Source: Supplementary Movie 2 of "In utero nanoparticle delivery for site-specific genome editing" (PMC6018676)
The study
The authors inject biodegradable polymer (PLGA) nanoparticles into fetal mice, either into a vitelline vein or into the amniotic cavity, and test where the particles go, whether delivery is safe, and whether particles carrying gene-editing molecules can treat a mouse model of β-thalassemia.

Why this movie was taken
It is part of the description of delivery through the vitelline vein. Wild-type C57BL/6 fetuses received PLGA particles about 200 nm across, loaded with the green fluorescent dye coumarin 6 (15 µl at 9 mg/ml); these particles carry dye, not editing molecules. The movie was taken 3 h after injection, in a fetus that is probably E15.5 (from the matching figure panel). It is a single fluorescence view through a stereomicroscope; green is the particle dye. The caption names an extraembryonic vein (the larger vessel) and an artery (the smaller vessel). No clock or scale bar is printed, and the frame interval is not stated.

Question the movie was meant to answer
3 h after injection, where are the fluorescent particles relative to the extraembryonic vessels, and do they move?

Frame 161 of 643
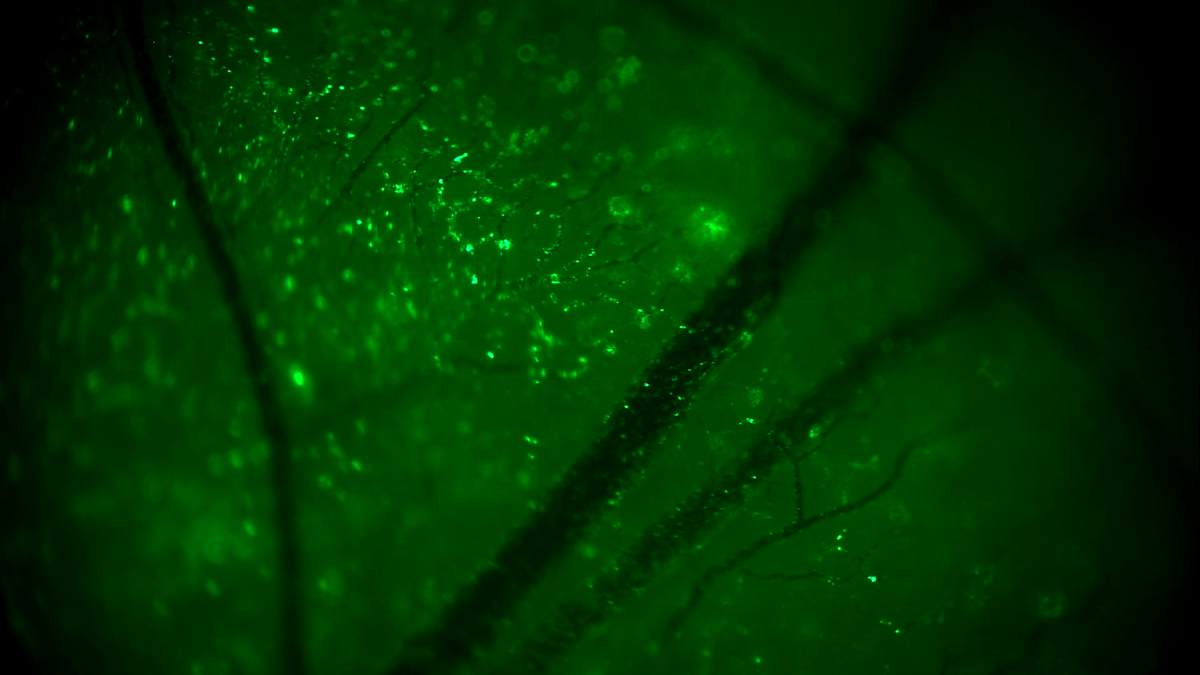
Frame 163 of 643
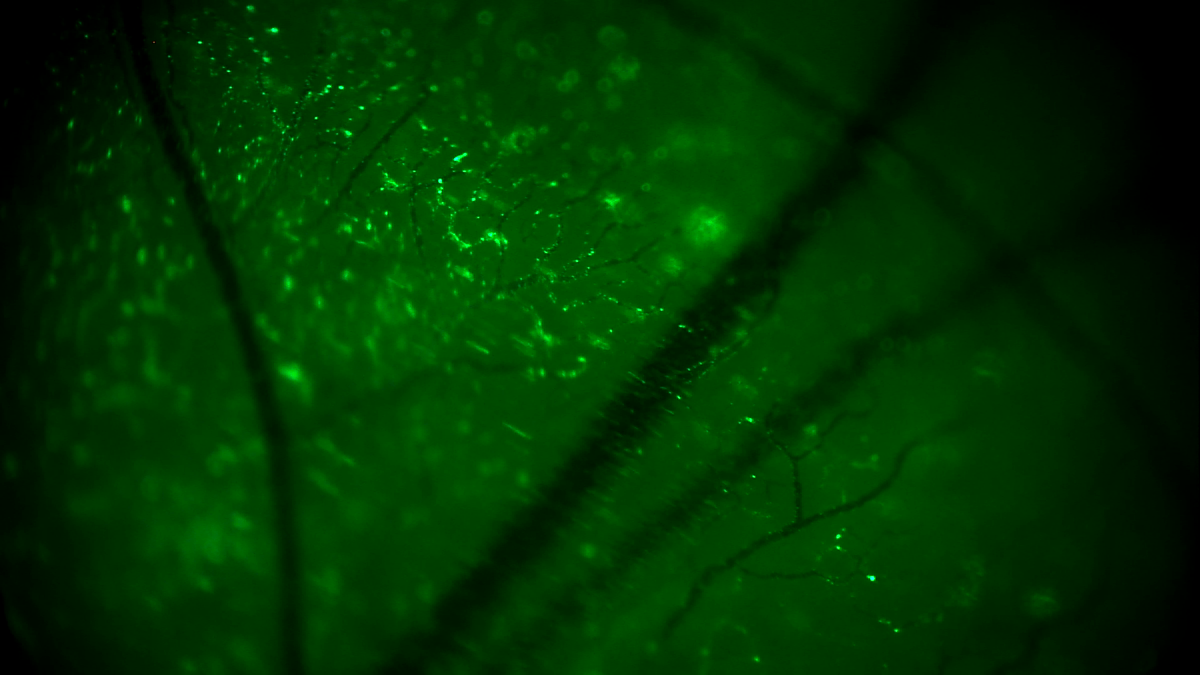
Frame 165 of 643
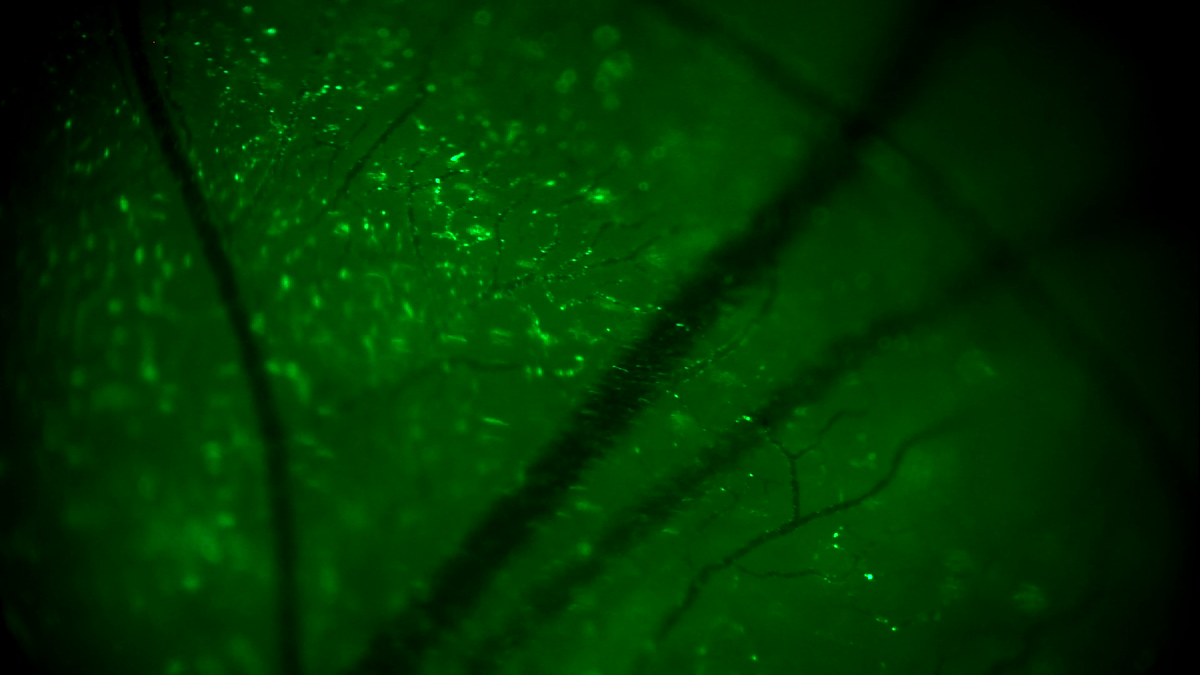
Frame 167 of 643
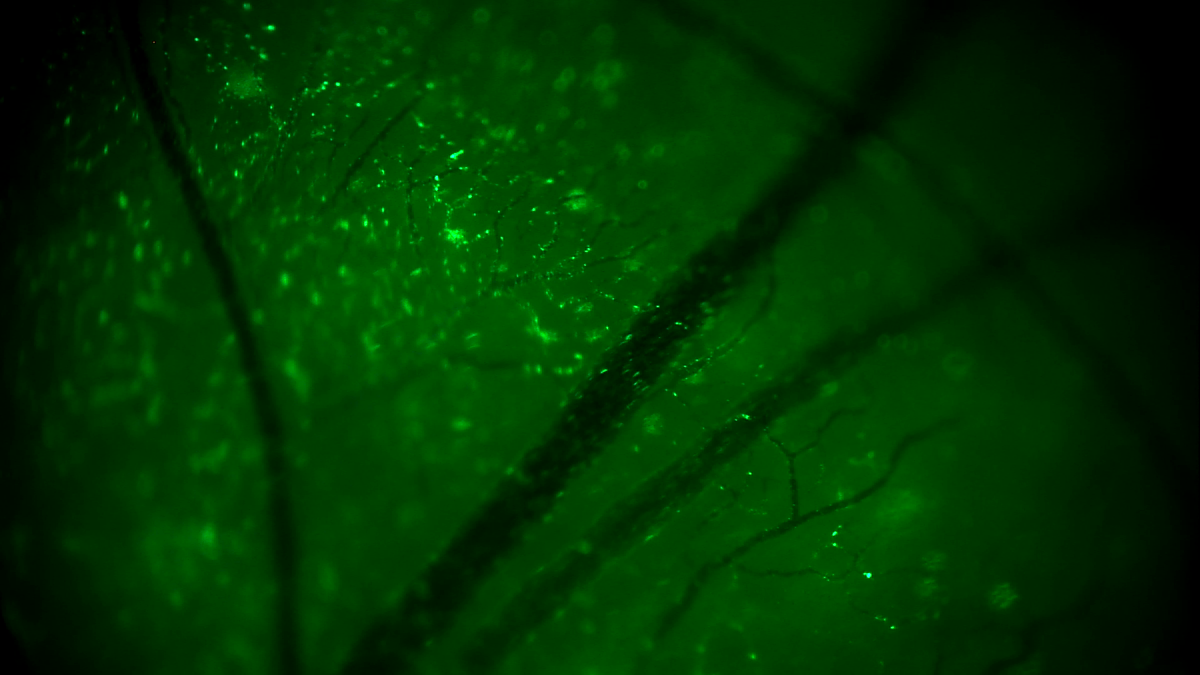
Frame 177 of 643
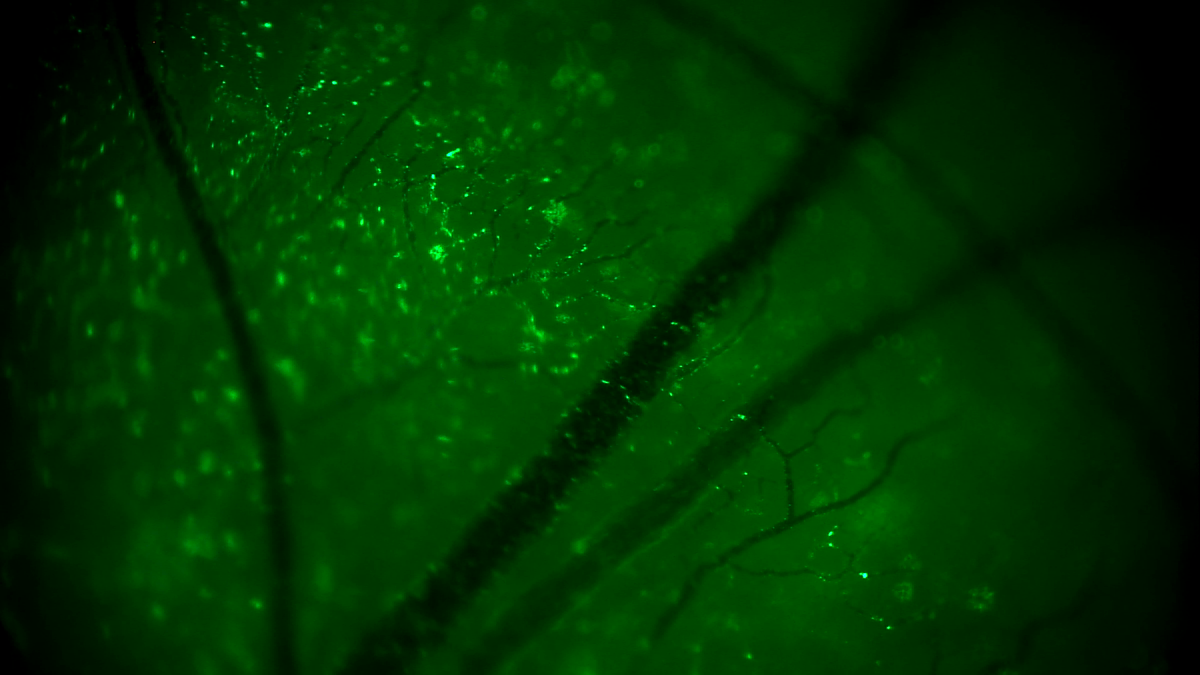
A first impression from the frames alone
The bead row at the vein's edge stays behind when the vein slides, so it probably belongs to another vessel. Seen: at rest, a curved row of puncta looks like part of the vein's wall. When the vein is pushed aside (167-181), the row stays almost where it was and stands clear as its own fine curved line, and the returning vein covers its side again. Inference: it is a fine bead-lined vessel in the covering layer. My frame 367 and 643 notes counted it as signal along the vein's edge. Without it, and without the bright fixed punctum over the vein that also stays with the covering layer, the movie gives little direct evidence of particles stuck to the vitelline vein's own wall. The retained pool may lie mostly in other tissue.

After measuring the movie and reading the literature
Beads at vein's edge belong to overlying layer
In one fetus, a row of glowing spots that seemed to line a large vein stayed put both times the vein slid sideways, so it lies in a separate layer above, apparently along a thin vessel, although one bright spot did ride with the vein.

Three hours after dye-loaded particles were injected into a fetal vitelline vein, a curved row of bright spots appears to line the edge of the large extraembryonic vein. Is the row part of that vein?

Tests that could not be run come first: there is no depth section, vessel marker, uninjected control or second fetus, and the other two movies are low-magnification injection views.

The row is not part of the vein. The vein slides sideways twice, and in 2 of 2 excursions the row stays with the fine vessels of the covering layer. In the first, the vein moves 40 px and the layer about 6 px; the row agrees with three other layer landmarks to about 1 px. Aligned to the layer, the displaced row matches the resting row at zero shift (0.82) and not at the shift expected from the vein (0.10-0.11); the second slide gives 0.91 at zero. Uncovered, it is a double line of spots along a thin dark tube, like other beaded branches in the layer. That the tube is a blood vessel with particles on its wall is inferred.

The broader claim is only partly supported. Of 19 bright static spots projected on the vein, 15 stay with the layer in both slides, against 11.6% in shifted controls. But 10 of those 15 are the row's own beads; outside it, only 5 of 9 stay. One of the 19, the brightest, follows the vein throughout (r = 0.988, 322 frames). A second tracking attempt with a smaller window lost it, and an off-vein spot moved by much the same amount, so it may sit in the vein wall or in tissue travelling with it. The movie therefore warns against counting the row as vein-wall retention; it does not show that retention is mostly elsewhere.

Which layer carries the row is open. One fine vessel shows very few moving spots (0.04-0.17% of pixel-frames, vein and artery 5-12%), fewer than an artificial test would have produced (2.1%). The count is still above background tissue, and fast or stopped flow could explain it. Uterine wall is possible, but the paper's maternal livers are dark.

The source text, Fig. 1 and Supplementary Figs 2 and 3 do not address this. Selective wall retention of particles is known, for example in zebrafish caudal vein. What is left as new is a caution about projected signal in this one movie. CD31-stained z-stacks including uterine wall, with an uninjected control, would settle it.

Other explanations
1. Row in the vein's own wall. Against: NCC 0.10 at the vein-predicted shift, 0.82 at zero. About 1%.
2. Vasa vasorum or tissue attached to the vein. Against: does not follow the vein in 2 of 2 excursions. About 2%.
3. Drift, refocus or splice. Against: row shares only the small layer drift while the vein moves 40 px and returns through intermediate positions with motion blur. About 1%.
4. A non-vessel fold or seam in the covering layer. Against: tube-like, continuous with a dark curved line, resembles the other beaded branches. About 10%.
5. Autofluorescence or debris rather than particles. No matching control; untreated fetus and most untreated sections are dim in Supplementary Figure 2. About 15%; would not alter the layer assignment.
6. Layer identity, yolk sac or uterine wall: unresolved.

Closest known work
Nearest opened: PMC9665412 (passages): injected supramolecular nanoparticles held on caudal-vein scavenger endothelium in zebrafish, lost without Stabilin-2. Same: particles held on selected vessel walls. Differs: species, particle, cell type identified, retention is on a vein.
PMC7858264 (opened passages): mouse yolk-sac intravital microscopy; the uterine muscle is cut to reach the yolk sac; microbeads injected for flow. Differs: no retained bead-lined overlying vessels in passages read.
PMC6018676 (source, opened): same movie, no layer separation.
Left as new: only that, in this movie, the apparent vein-edge row slides free of the vein. Other searches showed no matching report in titles or openings.

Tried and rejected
Greedy tracking of (647,383) hopped to neighbours (r = 0.00). A global path succeeded. A rerun of that path in a smaller window with coarser filtering lost the spot (r = 0.50, minimum intensity 8), so its vein-locking rests on a check and on the separate vein-frame persistence test (true in both excursions, but that frame is built from its own path, so not independent). In a check, (525,478) and (589,551) moved little, like the layer; (530,440) and (532,455) moved with the vein but passed through weak intensity (8). Whole-field block matching was unreliable in deep tissue. Hand count 17 of 21 replaced by 15 of 19. Spot (659,439), intermittent, not pursued. Fainter vein-frame candidates such as (606,415) not verified.

